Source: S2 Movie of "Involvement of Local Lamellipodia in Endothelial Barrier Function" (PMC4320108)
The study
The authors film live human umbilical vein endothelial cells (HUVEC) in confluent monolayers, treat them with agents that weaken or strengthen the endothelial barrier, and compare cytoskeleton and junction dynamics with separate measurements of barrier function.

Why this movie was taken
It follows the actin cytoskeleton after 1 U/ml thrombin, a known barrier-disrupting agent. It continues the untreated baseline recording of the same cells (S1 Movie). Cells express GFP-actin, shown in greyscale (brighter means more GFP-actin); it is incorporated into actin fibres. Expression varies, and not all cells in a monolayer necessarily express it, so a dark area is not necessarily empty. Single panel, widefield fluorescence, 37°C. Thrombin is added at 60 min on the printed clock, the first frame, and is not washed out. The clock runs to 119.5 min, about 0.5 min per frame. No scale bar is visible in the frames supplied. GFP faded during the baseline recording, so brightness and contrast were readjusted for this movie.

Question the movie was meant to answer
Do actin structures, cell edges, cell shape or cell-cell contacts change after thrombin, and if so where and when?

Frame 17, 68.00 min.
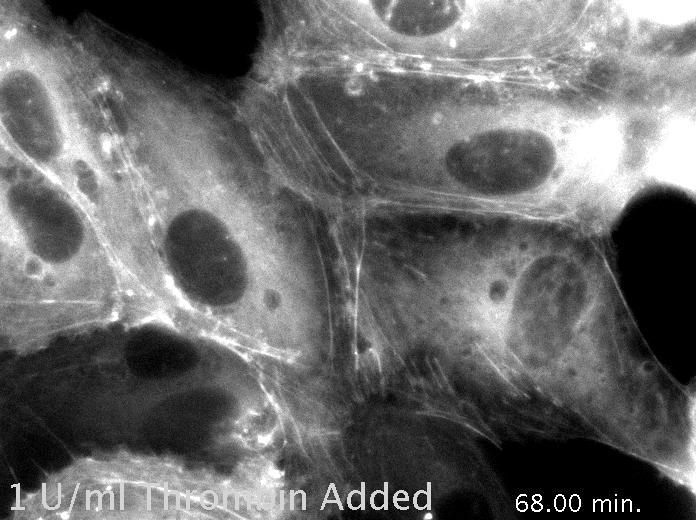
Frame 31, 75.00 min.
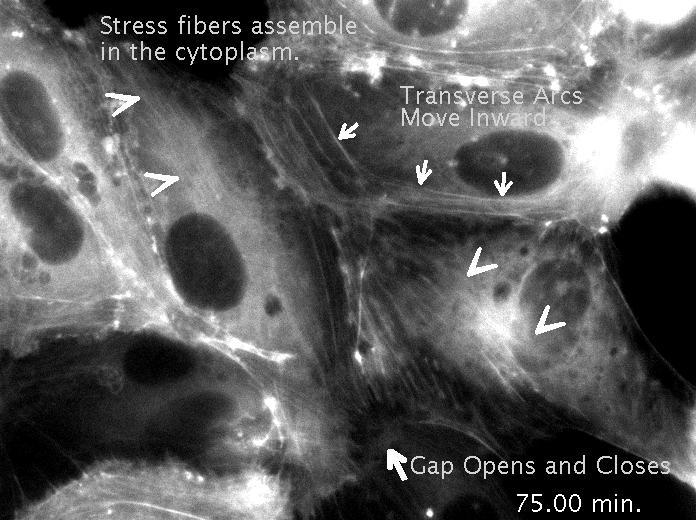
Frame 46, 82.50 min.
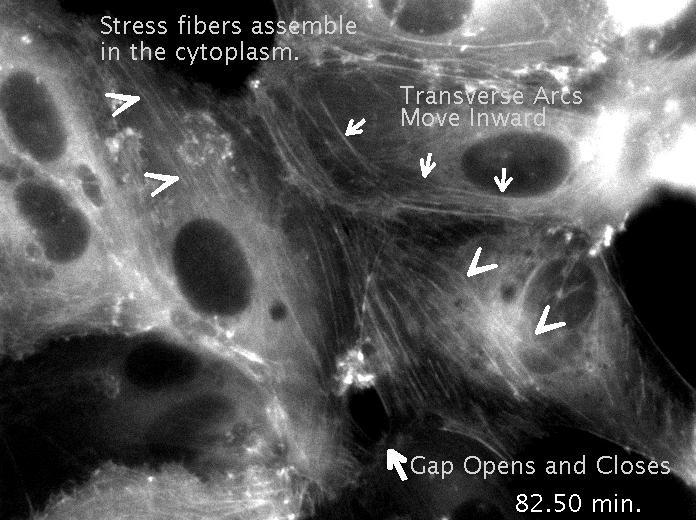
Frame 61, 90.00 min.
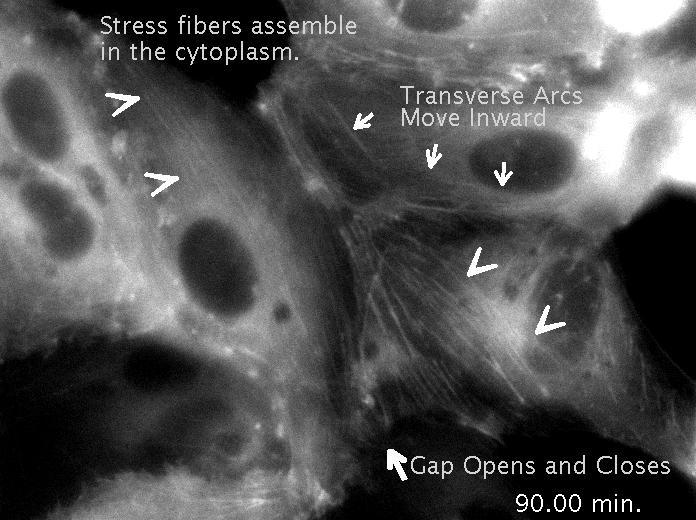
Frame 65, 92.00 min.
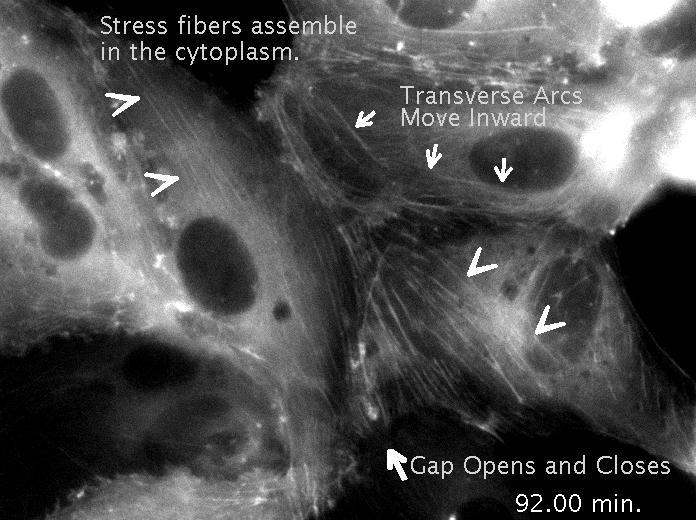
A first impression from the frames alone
A coiled actin-lined ring lasts about 20 min, flares and then disappears. Seen: a faint coil or double ring appears near 68 min, stays in nearly the same place through 83.5 min, brightens on one side at 85.5 min, weakens by 87 min and is not evident by 88.5 min. Dark actin-poor patches occupy this neighbourhood when focus returns at 90.5 min. The notes do not describe it. Its life is far longer than the few-minute coats in the right-hand cell. Inference: a large macropinosome or vacuole with a slowly remodelled coat, or a folded membrane invagination; the late flare could be a final constriction, fusion or uncoating event.

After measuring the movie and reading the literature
Vesicle cluster keeps its actin coat 25 minutes
In one cell of one movie, a cluster of small actin rings appears around dark spots 2 minutes after thrombin, lasts about 25 minutes, brightens threefold and vanishes within about a minute, leaving a dark patch nearby; that the rings coat vesicles, and that thrombin causes them, is untested.

What is missing comes first. There is no membrane or fluid marker, no depth, no mock-addition control and no second cell, so cause and mechanism are untested. The count is one cluster in one cell.

What is seen. Before and just after thrombin, the place left of the upper nucleus in the dim cell holds only a row of small dark spots. At 62.0 min adjoining actin rings outline them. The one-frame rise is the largest in the movie, and four times the largest in the baseline hour at that site. Vesicles in the right-hand cell ring at 61.5 min. The reader's start near 68 min is therefore late. The signal then weakens almost to background while focus sags, but registered images show rings throughout. They are several small rings, drifting partly with the nucleus.

Contrast is about 15 in the middle period, triples to 47 at 86.5 min and is at background by 87.5 min. Nearby cytoplasm does not follow, sharpness is steady and nothing shifts. Flare and loss are real.

What it may mean. A dark patch is present as the coat goes, about 10 px from the rings' dark interior in the nuclear frame, and images show it to the end. That favours shedding of a coat from vesicles that remain over collapse or fusion; I put this at 65%. Against it, the early spots and late patch differ in shape and place, and cannot be followed one by one. A surface fold is not excluded.

How unusual is it? Long-lived actin-lined clusters are not: the same cell carries one for the whole hour before thrombin, and three such structures precede blebbistatin in another movie. So thrombin is not needed for persistence. In the right-hand cell my automated lifetimes failed; of three spots readable by eye, one kept a ring about 5 min, one about 1 min, one none. One further vesicle there rims twice. That is too few to call this cluster exceptional. The one other full-field thrombin movie does not resolve coats.

Print. The paper reports brief actin on vesicles; Fig 1 and S2, S4 and S5 Figs do not show this cluster. Coated-then-uncoated vacuoles are described in acinar cells and coat shedding in macropinosomes; actin rings also mark granule fusion in HUVEC. What is left as new is one timed example in endothelium: about 25 min, a flare, an abrupt loss. My search was limited. A new case of a known kind.

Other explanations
(a) New macropinosome born from a ruffle, 12%. For: coat-and-shed sequence is established. Against: rings appear in place round dark spots; no incoming ruffle seen.
(b) Final constriction, exocytosis or fusion at the flare, 8%. For: contrast triples, then goes within a minute. Against: dark patch remains.
(c) Surface fold, dorsal ruffle or neighbour's edge, 10%. For: widefield, no z; an actin band lies just above the rings in frames 16-28. Against: closed rings, drift partly with the nucleus, dark interiors.
(d) Artefact, <2%. Focus and position steady at the loss, controls flat. Focus explains only the late apparent start.
(e) Actin cloud in the authors' sense (concentrically expanding), 3%. Compact and non-expanding here.
(f) Calcium actin reset or Weibel-Palade exocytic coats, low for the long phase: the reset reverts in minutes (a check abstract), exocytic rings sit at surface fusion sites. Either could contribute to the start; untested.

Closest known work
Nearest: PMC4320108 (source; opened, passages). Same: actin on vesicles right after thrombin, same movie. Differs: called brief. LEFT AS NEW: one cluster with about 25 min of coat, flare and abrupt loss.
PMC6023832 (opened, passages): F-actin coats, some incomplete, on large endocytic vacuoles in stimulated pancreatic acinar cells. Differs: cell type, origin by compound exocytosis.
PMC7469629 (opened, passages): actin-coated, then uncoated, then LC3 vacuoles. Same: coat lost, vacuole stays. Differs: acinar cells; order inferred partly from population counts.
PMC8590015 (opened, passages): new macropinosomes carry and shed an actin coat; without Phafin2 coats are kept until collapse. Differs: new vesicles.
PMC8794916 (opened, passages): actin rings at Weibel-Palade fusion sites in HUVEC. Differs: surface exocytic sites.
PMC5140269 (opened, passages): calcium actin reset. Differs: ER/perinuclear, minutes long.
PMC5927470 (abstract only): actin patches on a Coxiella vacuole; a lead.

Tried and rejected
Start at 68 min: rejected. Defocus or drift as cause of the loss: rejected. Rings unchanged since baseline: rejected, S1 shows only dark spots. Long-lived clusters only after thrombin: rejected by S1 and S9. Dark patch growing after the loss: not claimed, clipping. Automated coat lifetimes in the right-hand cell: failed twice, printed arrows, duplicate detections and track loss. By eye, 3 readable unobscured dark spots there: one ringed in frames 5-14 with a dip at 7-8 and gone by 20, one faintly rimmed around 5-6, one never. Another larger vesicle rims at frame 4 and again about 18-26. So 'most coats are brief' is not a measured population claim and is withdrawn.

